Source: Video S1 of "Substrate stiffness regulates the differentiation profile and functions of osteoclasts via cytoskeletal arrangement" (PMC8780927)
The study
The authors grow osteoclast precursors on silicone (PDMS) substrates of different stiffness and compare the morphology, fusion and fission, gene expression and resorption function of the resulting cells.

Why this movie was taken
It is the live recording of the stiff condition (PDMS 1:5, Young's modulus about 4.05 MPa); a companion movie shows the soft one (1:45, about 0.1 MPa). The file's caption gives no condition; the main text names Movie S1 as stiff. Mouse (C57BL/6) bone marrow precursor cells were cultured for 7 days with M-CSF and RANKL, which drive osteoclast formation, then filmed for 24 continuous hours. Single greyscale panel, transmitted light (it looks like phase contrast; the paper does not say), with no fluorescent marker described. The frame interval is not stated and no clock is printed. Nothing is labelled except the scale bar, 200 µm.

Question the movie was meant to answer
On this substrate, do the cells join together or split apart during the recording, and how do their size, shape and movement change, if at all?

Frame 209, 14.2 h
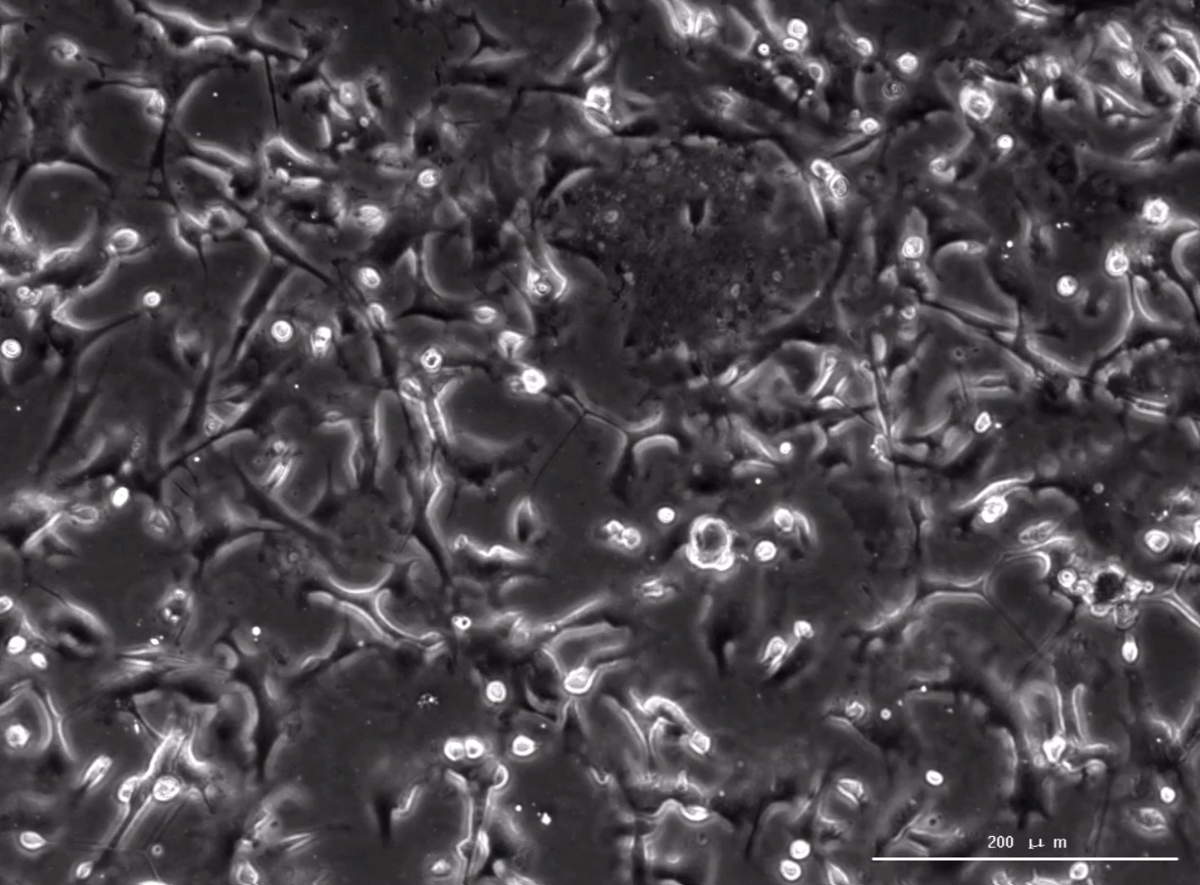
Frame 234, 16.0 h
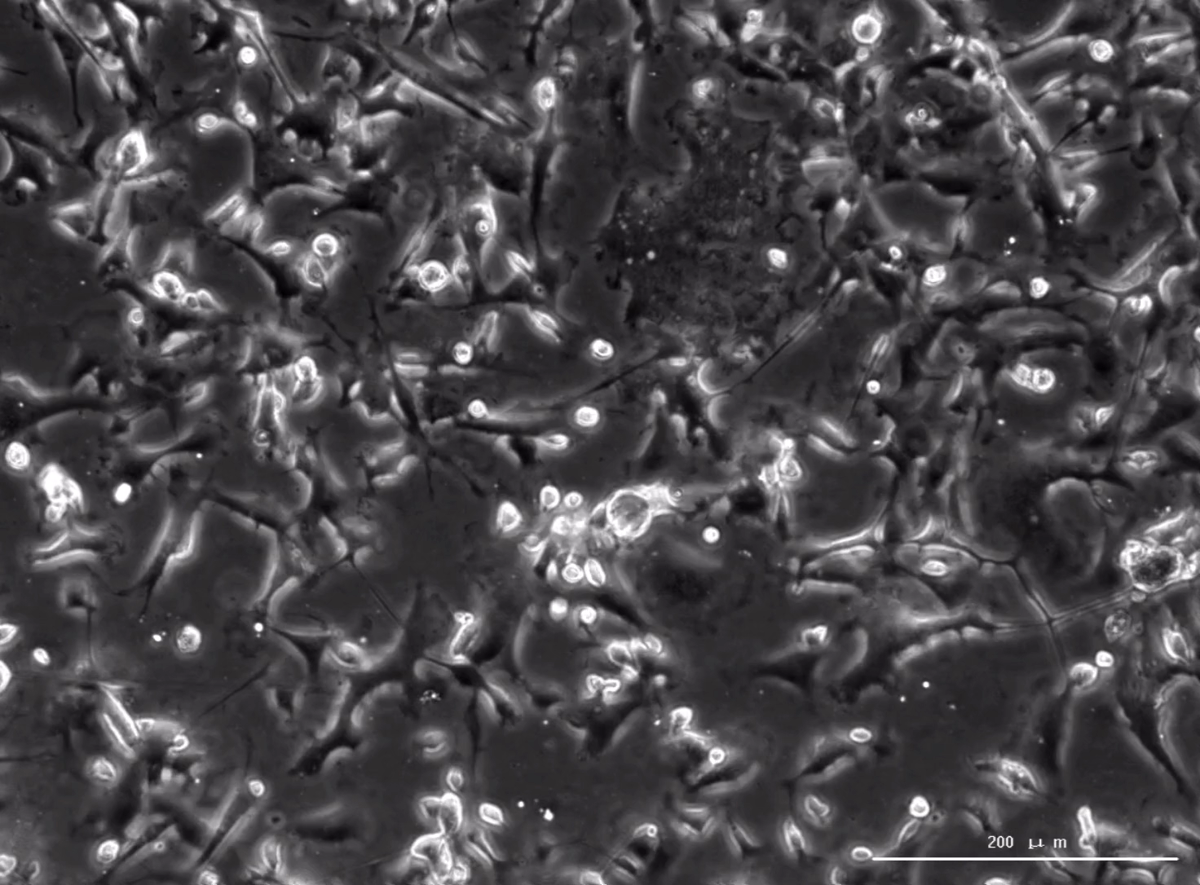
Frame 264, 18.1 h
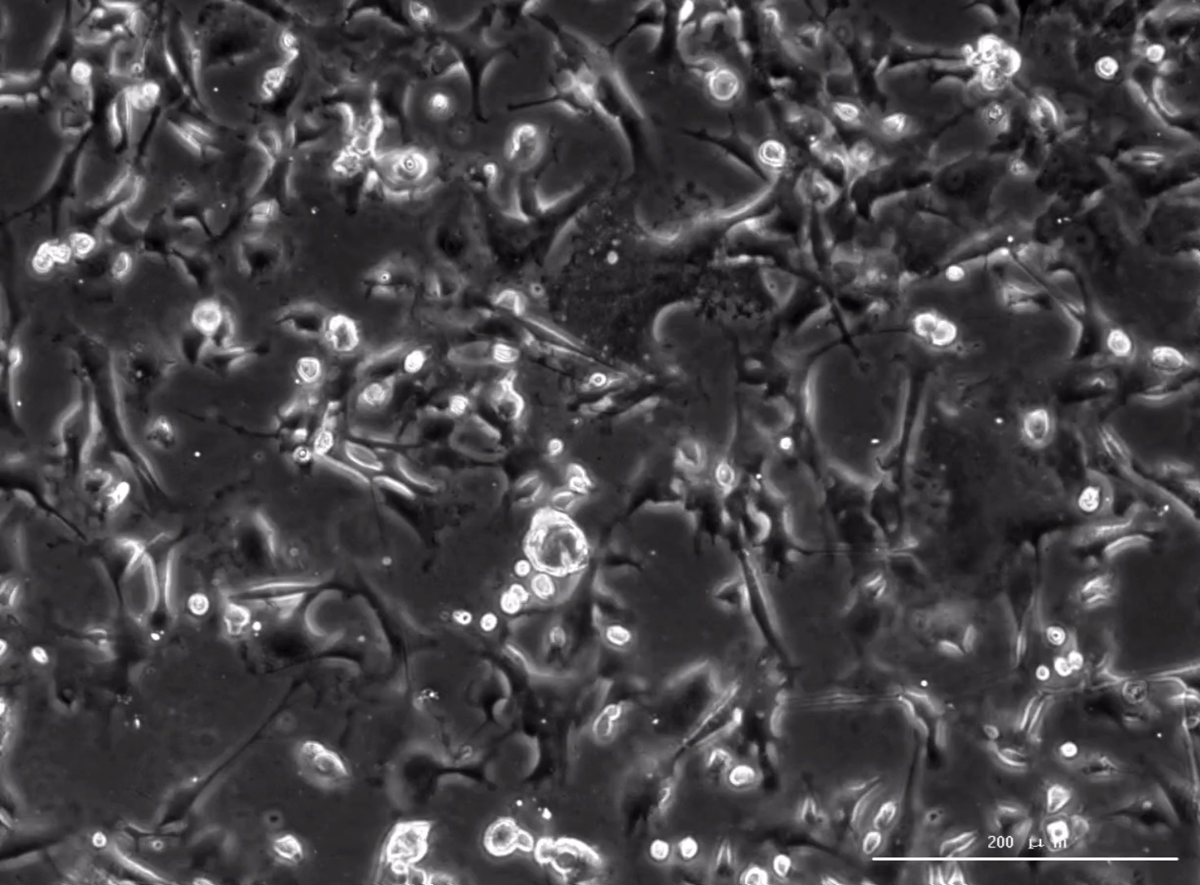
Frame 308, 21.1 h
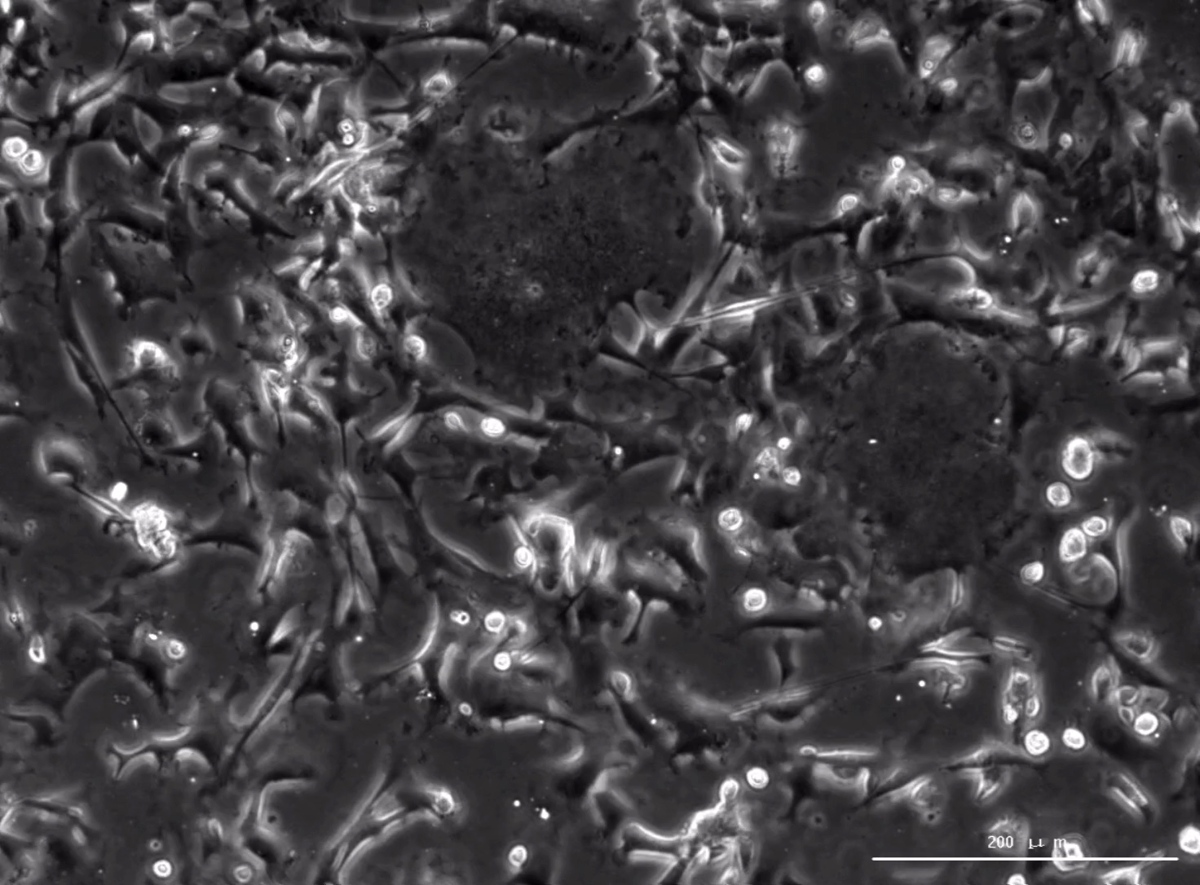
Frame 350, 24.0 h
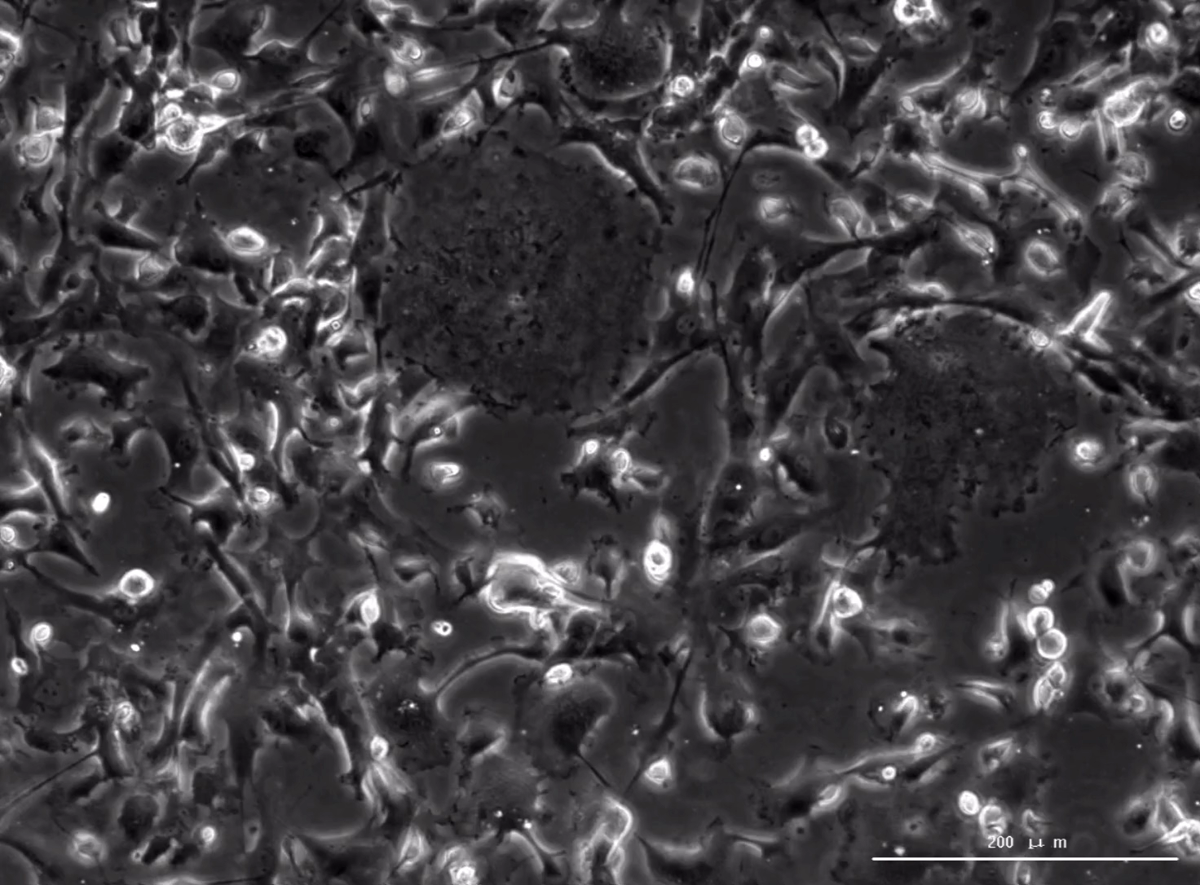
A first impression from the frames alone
The giant's projected area rises roughly tenfold in about 2 h without a visible joining event. Frames: the granular body measures about 60 µm across at 19.1 h and roughly 200 by 175 µm at 21.1 h, enlarging at every recorded step. As ellipses, this is about 2,800 to 27,000 µm². The second osteoclast stays broad meanwhile, so combined sheet area rises and simple transfer of area between the two does not explain it. Inference: a thick, contracted cell may have re-spread, part of the giant may have been hidden at 19.1 h, or precursors may have fused in between the 20-minute moments. These differ greatly for the fusion question.

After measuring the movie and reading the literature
One shrunken giant osteoclast spreads again within two hours
One giant bone-resorbing cell draws itself into a small knot and then widens again over about 100 minutes, most likely by flattening out, in the sequence that the paper shows as a small cell growing by rapid fusion.

The test that would settle this, counting nuclei or measuring volume at the smallest and largest size, cannot be run: the movie has no nuclear marker. What follows rests on one event in one cell.

Osteoclasts widen in two ways: they fuse with neighbours, or they flatten. In a transmitted-light movie both look alike. The first reader saw a giant widen about tenfold with no visible joining and left the cause open.

The widening is real but smaller than it looks. The file repeats each image about five times, so the rise is seen in six images 20 min apart. The compact granular body covers 2,731 µm² at frame 278 and 25,189 µm² at frame 304, a 9.2-fold rise. With side arms that may belong to the cell the rise is 3.5-fold. A fixed mark on the substrate is overrun by the edge, so drift is not the cause. The other giant keeps its area.

The time before matters most. At frame 258 the same body covers 14,257 µm²; it shrinks in all four images to frame 278 and then grows in all five to frame 304. A cell that draws in and then flattens explains this most simply, and its finer, fainter texture while wide fits thinning.

Several results go against a clean version. The cell had been larger, 31,891 µm² at frame 27, but between frames 128 and 159 it pulls into two or three bodies, so that early size is no ceiling. Since the split the largest outline before the event is 20,004 µm²; the final size exceeds it by a quarter. Texture does not peak at the minimum. Small granular patches beside the core at frames 278 and 283 could be pieces that later rejoin. I therefore give re-spreading as main cause 70%.

The source paper shows this same cell in Figure 2D, where 0 min matches frame 278, the minimum, and describes small osteoclasts becoming large "through rapid fusion (~80 min)". The panels leave out the contraction just before. Cells at the three early arrows beside it seem to remain outside one image later, though identity is uncertain. This does not show that no fusion occurred, nor does it touch the paper's other evidence. It shows that this example alone does not demonstrate growth by fusion.

That fusion and spreading are hard to tell apart is already known, as are fusion, fission and motility within hours. The soft movie has no comparable giant in the frames sampled, so stiffness dependence is untested.

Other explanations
(1) Growth mainly by fusion with precursors, the paper's reading: about 10%. For: precursors touch the cell, arrows are drawn there, final area exceeds frame 258, 20-min gaps. Against: preceding shrinkage and no large partner seen.
(2) Fission then re-fusion: pieces left behind between frames 264 and 278 rejoin after 278: about 10%. For: granular patches lie right of the core at 278 and 283, and this cell did pull into separate bodies at 128-159. Against: the core at 278 tapers into arms and the patches are small; continuity of the arms cannot be resolved.
(3) The core is only part of a cell still spread: about 7% as the whole explanation, and a sure contributor; with arms 3.5-fold remains.
(4) A different cell: about 2%; position, particle and texture are continuous.
(5) Drift or repeated-frame artefact: about 1%.
A few hidden fusions alongside re-spreading are not excluded (perhaps 30% that at least one occurs).

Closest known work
Nearest on the ambiguity: PMC3753467 (review, passages opened): a table note says an apparent promotion or defect in fusion cannot be distinguished from that in spreading; it also describes a resorptive/migratory, polarization/depolarization cycle. Same confound; no single-cell area trace in the passages read.
Nearest on the movie: PMC3349023 (passages opened): live mouse marrow osteoclasts, fusion, fission, motile compartments moving apart and together. Same cell type; no spread-area cycle of one cell in the passages read.
PMC3397214 (opened): fission within a few hours or less.
PMC6221100 (passages opened): phase contrast every 21 min, nuclei counted per fusion partner, which this movie lacks.
PMC8780927 (source, passages and figures opened): same cell, called fusion.
What is left as new: one measured contraction and recovery, in the published fusion example.

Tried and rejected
Automatic sheet detection missed the visible giant in several main-movie frames and flagged background in the soft movie; discarded, so it is not a negative control. "Final size was already reached at frame 27, so no added material is needed": withdrawn after the split at frames 128-159. Net area transfer from the second osteoclast: rejected. Drift: rejected. Nuclei and volume: not measurable. Outlines are by one observer, not blind and not repeated. Ten searches of titles and abstracts found no paper plotting one osteoclast's spontaneous contraction and recovery; a full-text match could have been missed.

